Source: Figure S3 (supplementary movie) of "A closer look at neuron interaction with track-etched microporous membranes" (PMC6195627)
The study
The authors grow human SH-SY5Y neuroblastoma cells, differentiated into neuron-like cells with retinoic acid, on track-etched polycarbonate membranes (20–25 µm thick) crossed by straight channels. Using fluorescence and electron microscopy, they test how pore diameter and seeding density relate to cell migration and neurite growth through the membrane.

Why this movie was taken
It is one of a small set of live recordings (Figures S3 to S6) that accompany fixed-sample electron microscopy of cells and neurites near pores. It is a single-panel, greyscale transmitted-light view with no fluorescent marker visible. The cells are most likely SH-SY5Y, but the caption does not state the cell line, pore diameter, seeding density or treatment. The frames carry no labels, so which objects are pores, cells or debris is not marked. A white scale bar is at lower right; its length is not given. The frame interval and total duration are not stated, and no clock is printed.

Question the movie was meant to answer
How do living cells and their processes behave on the membrane surface and around its pores over time?

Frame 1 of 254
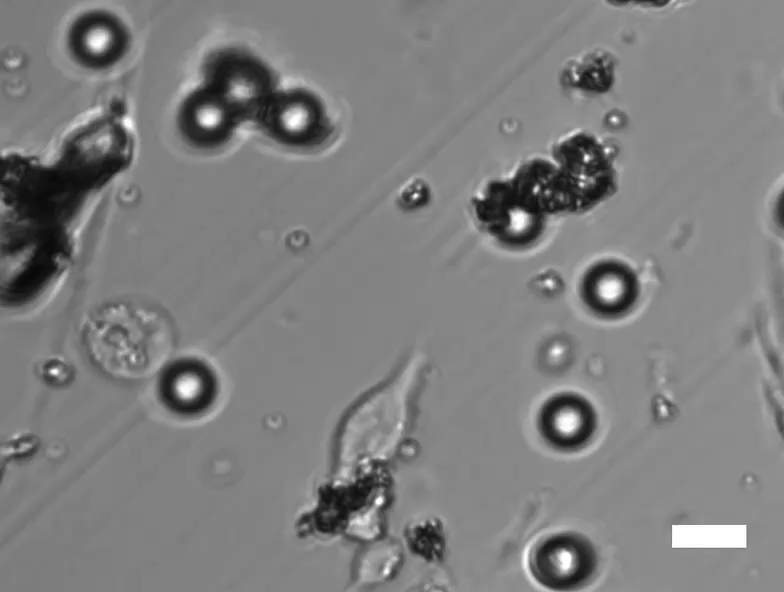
SH-SY5Y cells, if that is what these are, extend neurites by pushing dynamic, actin-rich growth cones forward while microtubules fill and stabilise the shaft behind. Adhesion to the polycarbonate gives those processes traction, and each pore interrupts it with an edge that a process can cross, skirt or enter. The movie can test which of these happens, and whether whole cell bodies move too.

The membrane here is sparsely occupied. The uniform dark rings with bright centres are probably pores, some overlapping as randomly etched tracks do, though rounded cells could look similar and only movement would settle it. The clearest attached cell is spindle-shaped, with a smooth body tapering to a point, so it is adherent and polarised; its other end meets dark granular material, likely debris or dying cells. At the edge of the field, a thick, dark mass ends in a blunt tip. It could be a cell aggregate, but the study's companion recordings show similarly dark, blunt-ended bodies that are probably tilted or overlapping channels, so it may be part membrane. A faint thin line beside it may be a neurite or membrane texture. Nearby, a round, pale, granular cell lies against a probable pore without visible processes; its swollen look suggests a damaged or dying cell, but a poorly spread living one is possible. One frame cannot show whether any process is growing or has entered a pore.

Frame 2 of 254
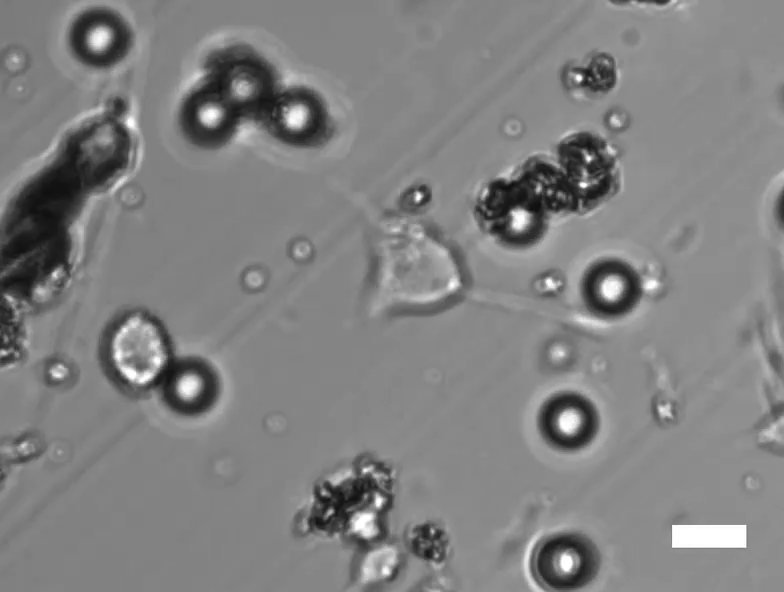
The cells have changed too much between these two frames for one continuous step, and one change runs the wrong way. The pale, swollen cell by the pore is now smaller, compact and refractile, implying a denser, probably intact body. A swollen, lysed cell would not normally recover this way, so the first frame was most likely recorded later and placed out of sequence; a living cell that has rounded up is the weaker alternative. The history of these cells is therefore best read from here.

A polygonal, spread cell occupies membrane that is bare in the first frame, and no spindle cell lies beside the debris. It may be the same cell, with the two positions about two body lengths apart, though no intermediate links them. The cell is anchored by opposing thin processes, probably microtubule-filled neurites: one points toward the pore cluster, while the longer one runs to the edge of a lone pore and appears to skirt it, without visible entry. The dark rings are in the same places in both frames although the cells differ, supporting their identity as pores.

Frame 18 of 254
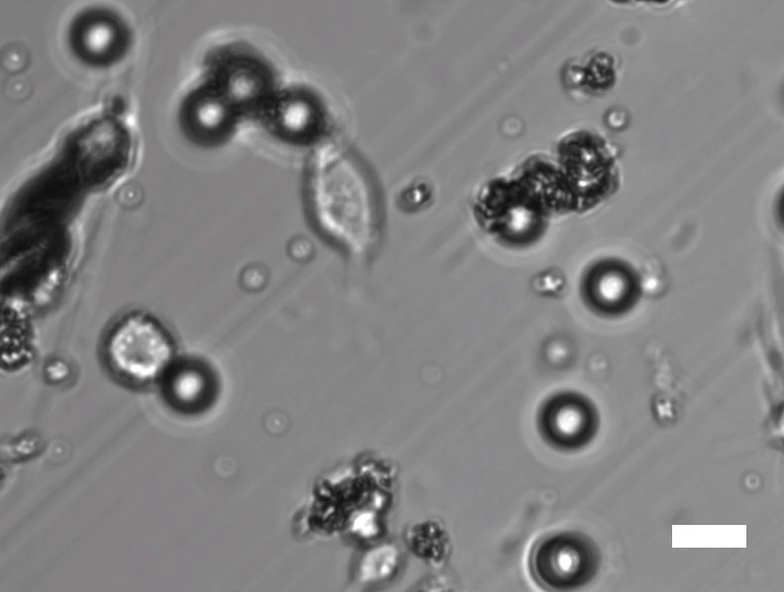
The cell is migrating toward the pore cluster, and the long process that earlier notes called a probable neurite behaves as its trailing tail. The body was already advancing while that tail still reached toward the lone pore. The tail then shortened, collapsed quickly into a bright knob at the cell edge and disappeared, while the polygonal cell narrowed into a spindle. This sequence fits rear adhesions releasing and actomyosin contraction drawing the tail in, with no sign that the pore held it.

The front, which already pointed at the cluster through a thin process, became granular and knobbly, probably from membrane ruffling or vesicles, and has now reached the nearest pore's rim. Contact is clear, but the dark rim hides whether any part has entered. A faint new tail marks the present rear. The cell brushed past a small particle that stayed put, so this is crawling, not drift.

The round cell stays beside its pore without processes.

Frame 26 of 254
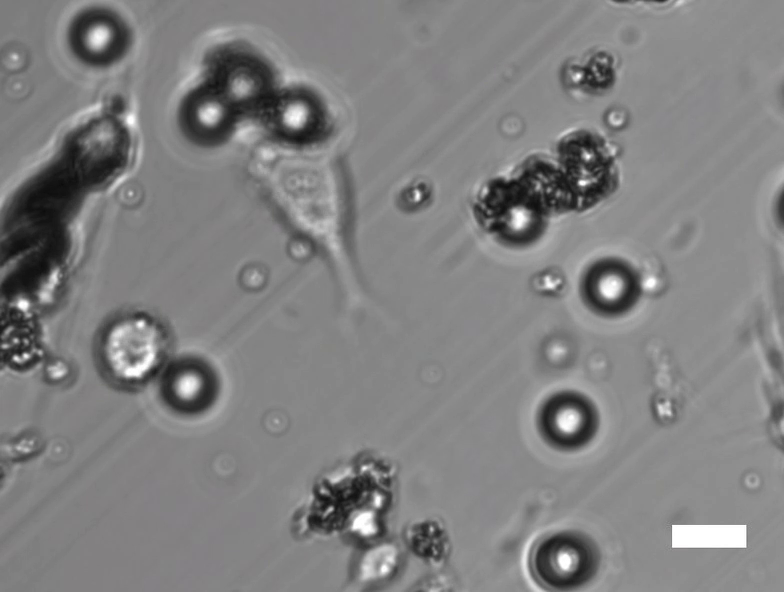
The cell has redirected its leading edge along the pore rim instead of visibly sending its body down the channel. Where a narrow tip touched the nearest pore, the front has broadened into a triangle, and a granular, knobbly corner has pushed sideways along the cluster. Actin-driven protrusion is probably favouring the polycarbonate beside the hole, where new adhesions can form. The body and its probable nucleus have shifted the same way, which fits contractile pulling behind that new front. A thin process hidden in the dark rim could still be probing the pore.

At the rear, a faint stub has become a distinct tapered process with a forked tip. Its tip stayed near the same spot as the body moved, so it was probably drawn out from a held adhesion. The fine branches could be retraction fibres or new outgrowth; later shortening would favour another migration tail over a lasting neurite.

The round cell shifts slightly and its internal granules rearrange, but it neither spreads nor grows processes, suggesting weak attachment.

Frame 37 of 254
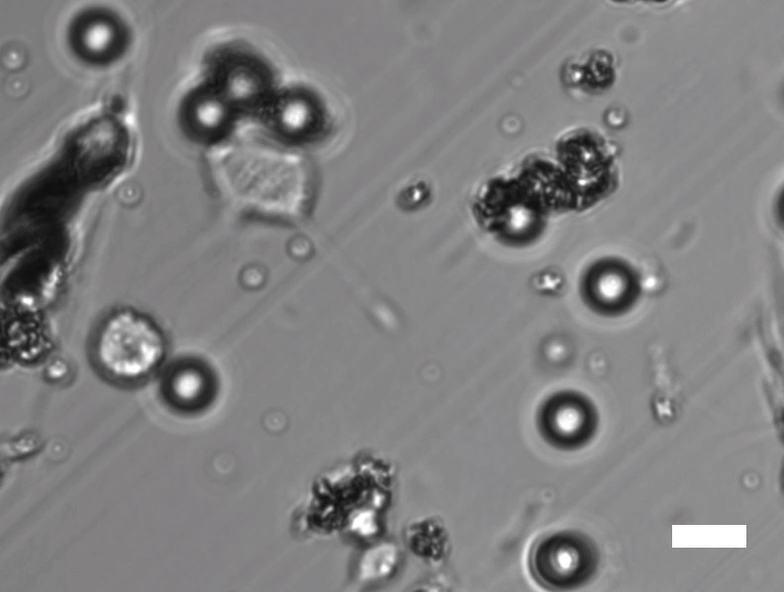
The cell moves sideways along the pore cluster while its rear process reaches the opposite way in two steps, so that process is no longer explained simply by being left behind. One of the fine branches at the forked tip first lengthens a little, while the other withdraws. The bright swelling at the fork then runs out along the surviving branch and stops at its end without passing it. The branch's outgrowth is more than a tail drawn from a fixed adhesion, but the moving swelling looks more like cytoplasm flowing along a fibre already laid down than an advancing growth cone. The shaft then thins to a straight, faint thread and the tip slips back slightly, suggesting tension and perhaps the start of retraction.

The body's tapered rear pulls in rather abruptly, and the triangle becomes a broad quadrilateral bordering two pores. Rear adhesions probably released while the side nearer the second pore spread, absorbing the knobbly corner. The body still lies on the polycarbonate, with no visible loss of volume into a channel.

The round cell only jostles and rearranges its granules beside its pore.

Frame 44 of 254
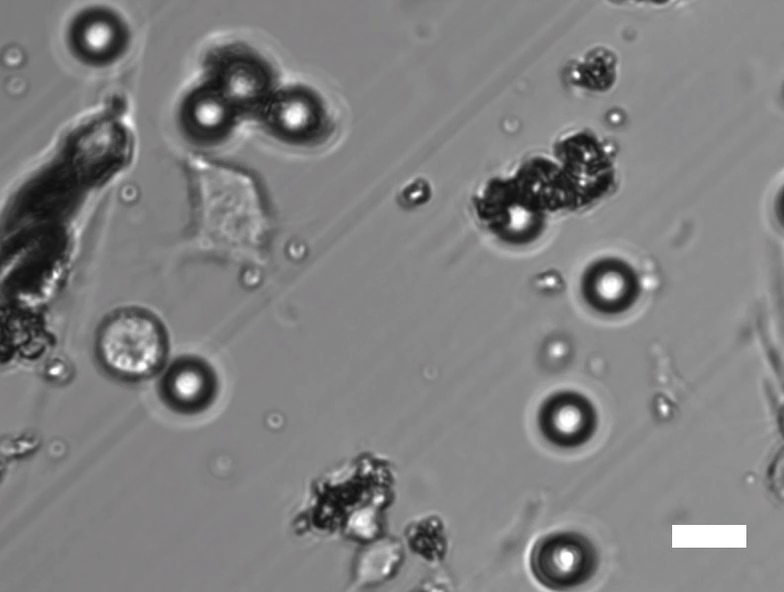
The cell reverses direction and crawls away from the pore cluster, so its stay at the rim was temporary. A faint, ruffled protrusion appears first on the side facing away from the pores, while the long process is still extended. The process's swollen tip then slides rapidly back toward the body and is gone soon after. That collapse favours a transient migratory process over a lasting neurite, whether or not it had grown actively earlier.

The body next lengthens toward the new, fan-like edge, and its pore-facing side peels back. Actin polymerisation is probably driving the new front while contractility releases the old adhesions. The corner beside the second pore narrows to a bright point, probably the last adhesion on that side, now the rear. It touched the dark rim until just before the current frame, and now a narrow gap separates them, though a focus change at the same moment exaggerates it. A short, faint strand, probably a retraction fibre, trails from that corner past the pore's outer edge. It is not seen to enter the channel, so the last hold was more likely on the polycarbonate beside the pore.

The round cell remains unspread; its smoother granules in the current frame may reflect the same focus shift.

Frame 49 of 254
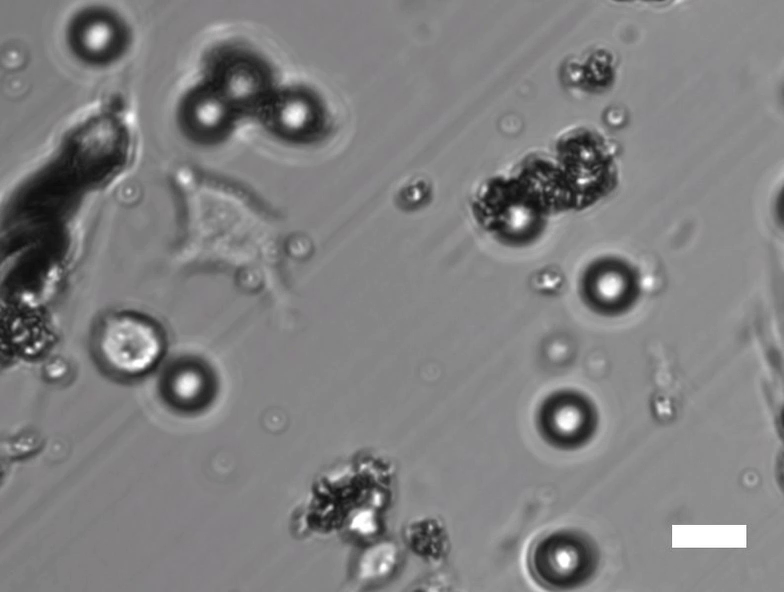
The cell continues away from the pore cluster but turns its front, swapping the broad fan for a narrow process on the side farthest from the pores. A faint thread shoots out early, past a small particle, and its tip then advances little while the base thickens and the neighbouring body margin spreads to a second particle. This suggests quick actin-driven extension, then a pause as cytoplasm fills the shaft; it could become a neurite or be another migratory probe.

The fan fades to a blunt corner, so it was not, as I suggested earlier, the lasting front; protrusions are probably competing for limited actin and membrane. Inward-curving edges between corners fit a contractile cortex stretched across a few adhesions. The bright rear knob slips farther from the pores but persists, so it probably marks a yielding adhesion or bunched membrane rather than a fixed anchor.

The round cell's brighter centre may be focus drift, since other objects also change sharpness; it remains unspread.

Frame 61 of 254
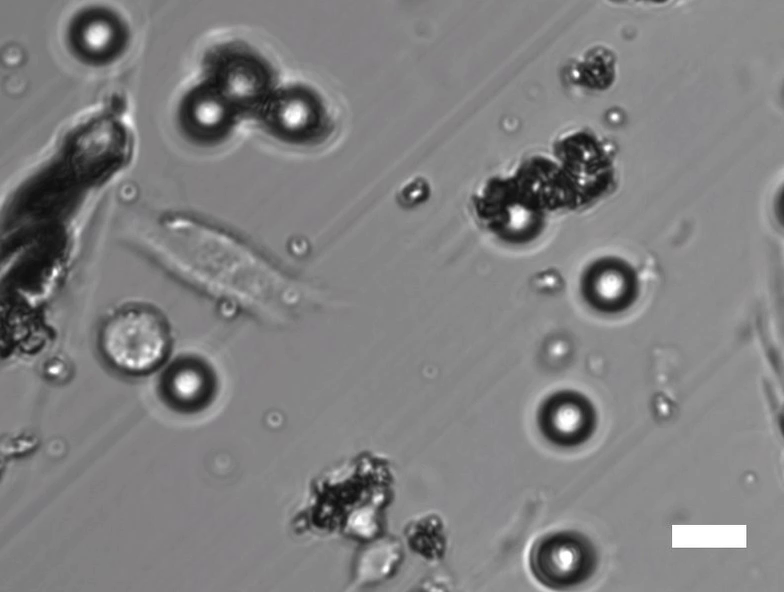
The cell abandons its single direction and stretches between two opposing protrusions, becoming a long spindle. The thin thread pointing away from the pores lengthens briefly, then fades as its base blunts, so it was a short-lived probe rather than a neurite. Meanwhile a faint protrusion from the opposite corner grows steadily toward the dark aggregate and broadens, almost reaching the faint line beside it. Only later does the first end advance again, splaying into fine spikes on a new heading.

Competing actin-driven fronts pulling on a shared contractile cortex would explain the narrowing. The spindle lies across the membrane's fine scratches, arguing against simple alignment along them. The bright knob flattens into the pore-facing margin, supporting bunched membrane over a fixed anchor. A particle at the opposite margin shifts early as the cell moves, so it was pushed or carried, while its neighbour stays put.

The aggregate could offer an adhesive target, but attraction is unproven. The round cell remains unspread.

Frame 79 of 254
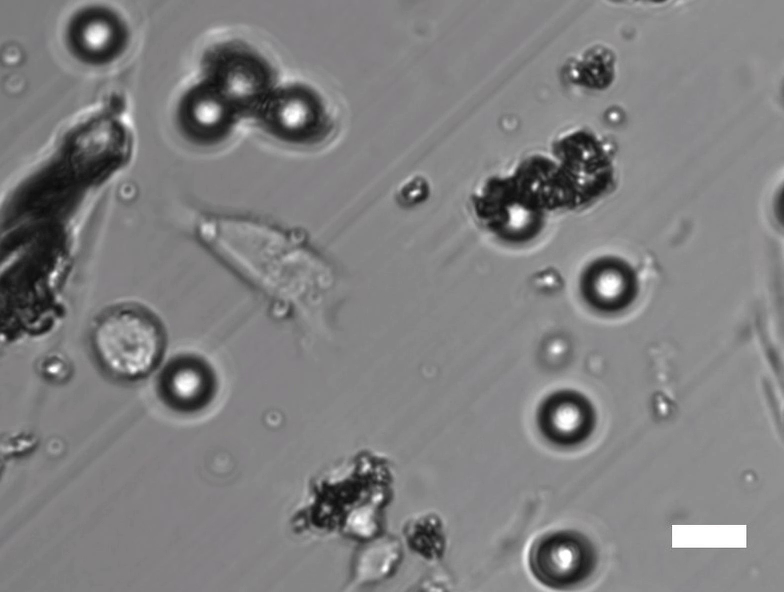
The cell settles the tug-of-war between its two ends, giving up its hold toward the aggregate and becoming a wedge with a broad front and a narrow rear. The aggregate-facing protrusion collapses first and quickly. A thread then becomes clear, but from the old pore-facing corner, marked by the bright patch, where faint strands already trailed; it is not the remnant of the collapsed protrusion. It reaches close to the aggregate's blunt tip, thickens briefly, then shortens and fades. A retraction fibre over that side's last adhesions is the likeliest reading. The cell lets go on this side, which weakens the idea that the aggregate attracts it, though the thread could have been anchored at the aggregate's edge.

The bright patch sits at the thread's base and becomes a knob, so it had not been absorbed as my last note implied. It probably marks cortex and membrane bunched where contraction draws in the rear.

Meanwhile, the opposite end widens, and its fine spikes swing to a new heading, suggesting that actin assembly shifts along the front. The particle on one flank travels with the cell, so it is probably stuck to its surface.

The aggregate's lower end rearranges late, through living contraction or loose debris. The round cell shifts slightly, still unspread.

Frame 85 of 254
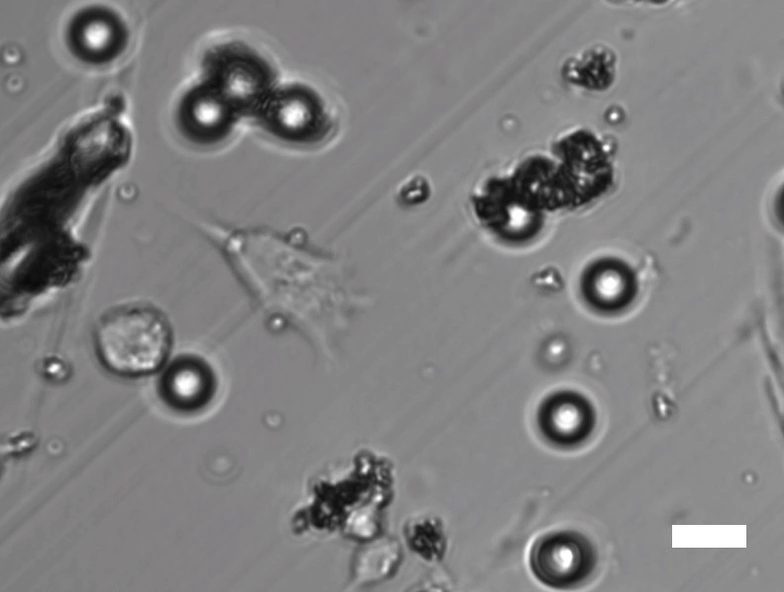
The cell commits to crawling away from the pore cluster, its front widening while its rear follows. Fine spikes now project from two corners of the front rather than one, probably filopodia or ruffle edges where actin pushes on new adhesions; individual spikes change quickly, but the broadening persists. The bright knob advances steadily with the body while the tip of the rear thread stays near the same spot. The thread is therefore being drawn out and made more distinct, which supports a retraction fibre held by a last adhesion. It ends on bare membrane short of any pore, so no channel is anchoring it.

The particle on the cluster-facing flank stays put as the cell slides past. The opposite one shifts only slightly, lagging behind the body, so my last note's firm attachment to the cell surface now looks too strong.

The aggregate's lower end bulges sideways and pulls upward, most abruptly at the end, while its upper end holds. Contracting cells or a swinging loose flap would both fit. The round cell becomes slightly squarer without extending processes.

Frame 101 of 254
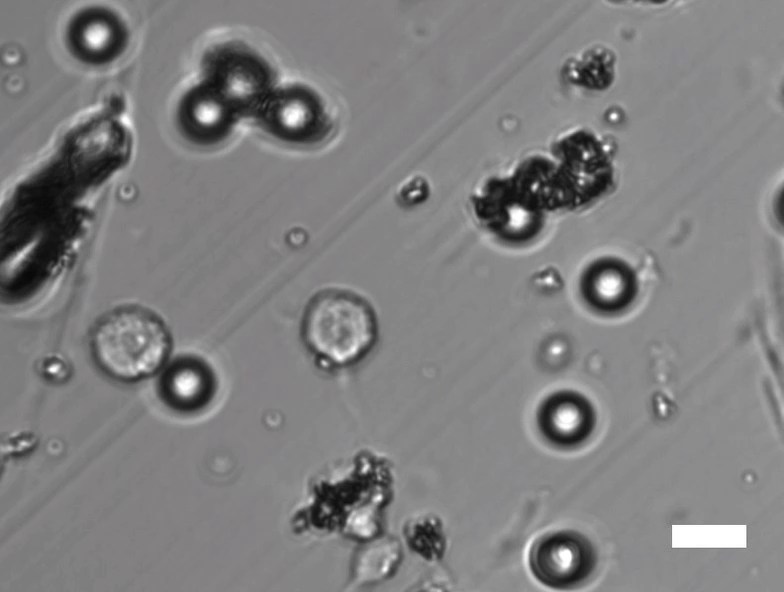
The cell stops crawling and rounds up, so the commitment I described in the last note was short-lived. Its front spikes pull in first and quickly, while the rear thread briefly persists, then fades as the rear and its bright knob merge into the body. The body becomes a compact, granular sphere near the former front, well clear of every pore. Adhesion release with contraction of the cortical actomyosin is the likely mechanism. The cause could be mitotic entry, stress or weakened attachment; a cleavage furrow, blebbing or respreading would separate these. The smooth outline shows no blebbing so far.

The particle on the flank stays at the cell margin as the body moves, so it does seem attached after all. A faint thread appears late toward the debris below, probably a new fine protrusion, though a retraction fibre coming into view is possible.

The older round cell, more circular now, looks similar, so roundness alone need not mean it is dying. The aggregate's lower end rearranges again.

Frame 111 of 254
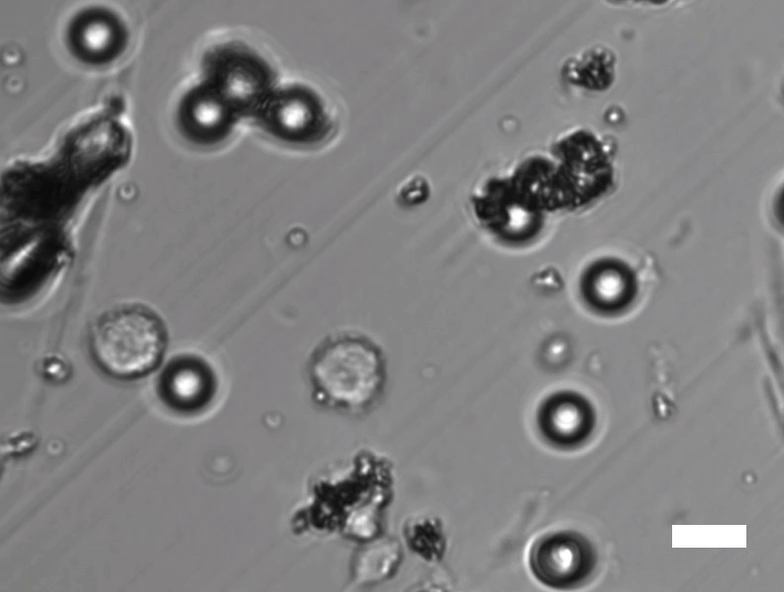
The cell keeps moving while rounded, so rounding has not stopped migration as my last note claimed. It travels about half its diameter toward the debris, along the path of the faint thread, moving fastest early and then slowing. The thread shortens to small stubs at the leading margin and is no longer visible by the current frame. A brief fine projection at the opposite side looks like a trailing fibre. A short-lived adhesive process probably pulled a weakly attached body forward, though recoil of an older retraction fibre could do the same. This makes mitotic rounding less likely, and there is still no cleavage furrow. The margin now looks rougher, perhaps from small ruffles or blebs. The flank particle travels with the cell, supporting attachment.

The aggregate's granular middle draws back over several frames toward the blunt tip, opening a notch and exposing a smooth, bright-streaked lobe that stays put. Contraction or a shifting loose mass could explain the movement; the still lobe and tip may instead be membrane, such as tilted channels, under the moving material. The faint lines beside it stay put, favouring membrane texture over a process under its tension. The older round cell briefly becomes angular, then rounds again without spreading.

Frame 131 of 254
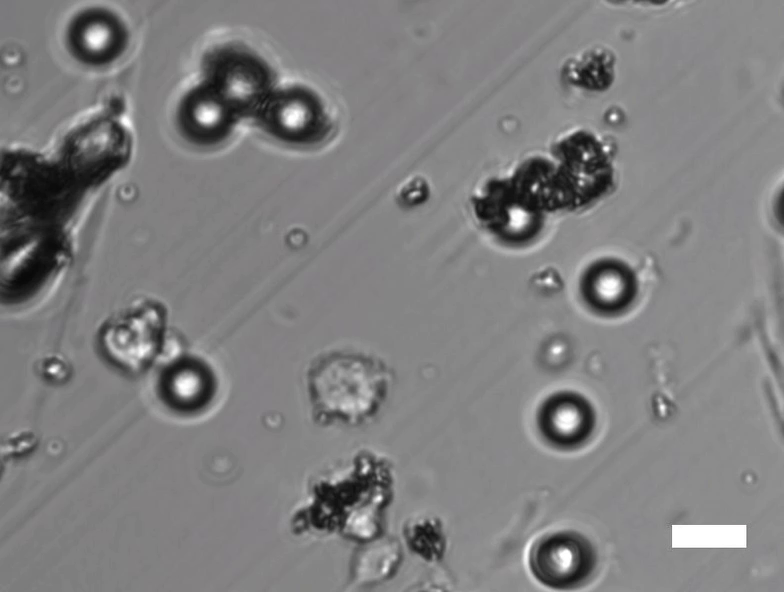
The long-rounded cell beside the lone pore is probably starting apoptosis, which strengthens the early suspicion that it was failing rather than just poorly attached. It keeps its size and smooth outline for most of the interval, then shrinks. A small bright lobe pushes out toward the pore, and very quickly the whole body turns lumpy and refractile. Volume loss followed by vigorous blebbing fits caspase-driven actomyosin contraction, in which cortex and membrane separate locally and cytoplasm bulges through. The lobe meets the pore rim, but entry is not visible. Violent non-lethal blebbing or a distorted division remains possible; blebs that retract and a restored round outline would argue against death.

The formerly migrating cell differs: it keeps its size, creeps slightly toward the debris, and its margin becomes scalloped and squarer, with small knobs at the corners. Those are probably small ruffles or blebs, perhaps the first step of respreading.

The aggregate's upper part shifts only modestly.

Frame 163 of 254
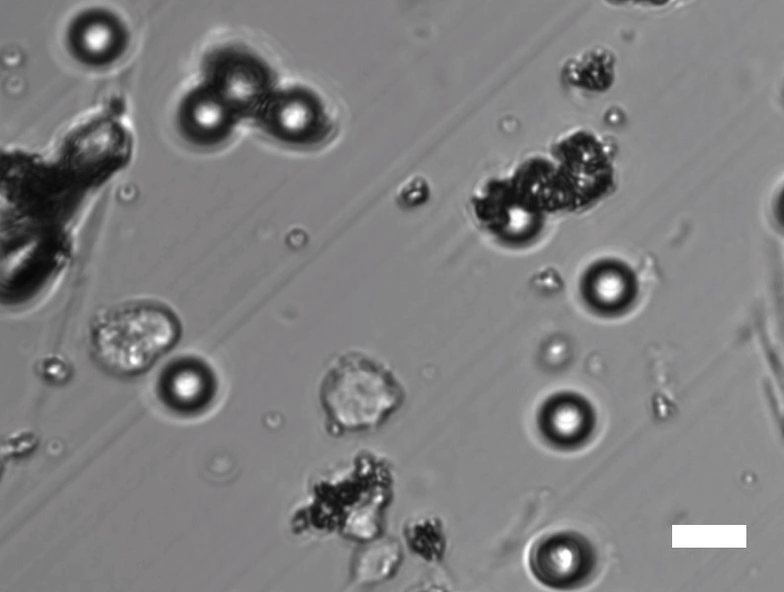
The cell beside the lone pore goes through large-scale blebbing and then regains a nearly continuous outline, but this does not settle whether it is recovering or dying. The lobe facing the pore withdraws early, leaving a knobbly body. A large smooth lobe then bulges away from the bright, lumpy part, with a deep cleft between them. That fits the cortex tearing or detaching and pressure driving cytoplasm into the bulge. The cleft fills in and the lobes merge more slowly into an oval, granular body, so this is no completed division. The large lobe is absorbed into the outline rather than pulled back, and the earlier round form does not return. Cortex rebuilding could explain the smoother outline, but so could gradual swelling on the way to secondary necrosis; respreading or progressive fading would separate them. The pore did not hold the first lobe.

The other rounded cell keeps its size and extends small, short-lived points around its margin, shifting slightly sideways late on. One small knob persists at its debris-facing side, perhaps a bleb or the attached particle. These points are probably weak adhesive probing, without lasting respreading so far. The aggregate stays quiet.

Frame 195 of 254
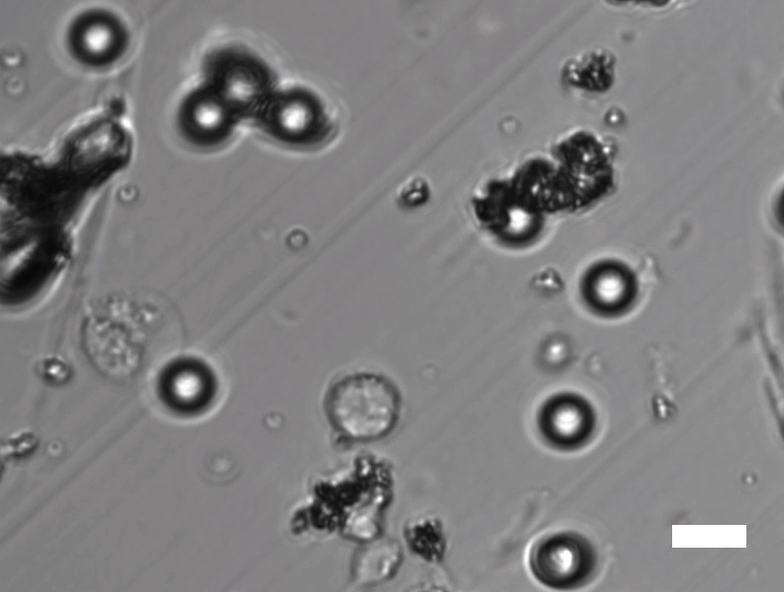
The cell beside the lone pore dies by lysis, so the smoother outline in the last note was no recovery. It stays dense and sharply outlined at first, then a clear crescent opens beside the pore and the cell becomes a pale balloon with a thin, smooth edge within a few frames. Its sudden loss of contrast suggests that the plasma membrane has become leaky, letting water in and soluble protein out, so the interior now refracts light much like the medium. The granular remains, probably nucleus and organelles, then slowly fade and loosen on the side away from the pore. Coming after shrinkage and blebbing, this fits secondary necrosis, the rupture that follows when an apoptotic cell is not cleared by phagocytes [PMC12401683], though primary necrosis is possible without a death marker. The pale, swollen cell in frame 1 resembles this state, supporting the idea that frame 1 was recorded later.

The other cell remains intact and dense. It smooths, briefly forms a point toward the debris, then rounds again and shifts that way with its knob, probably through weak, short-lived adhesion.

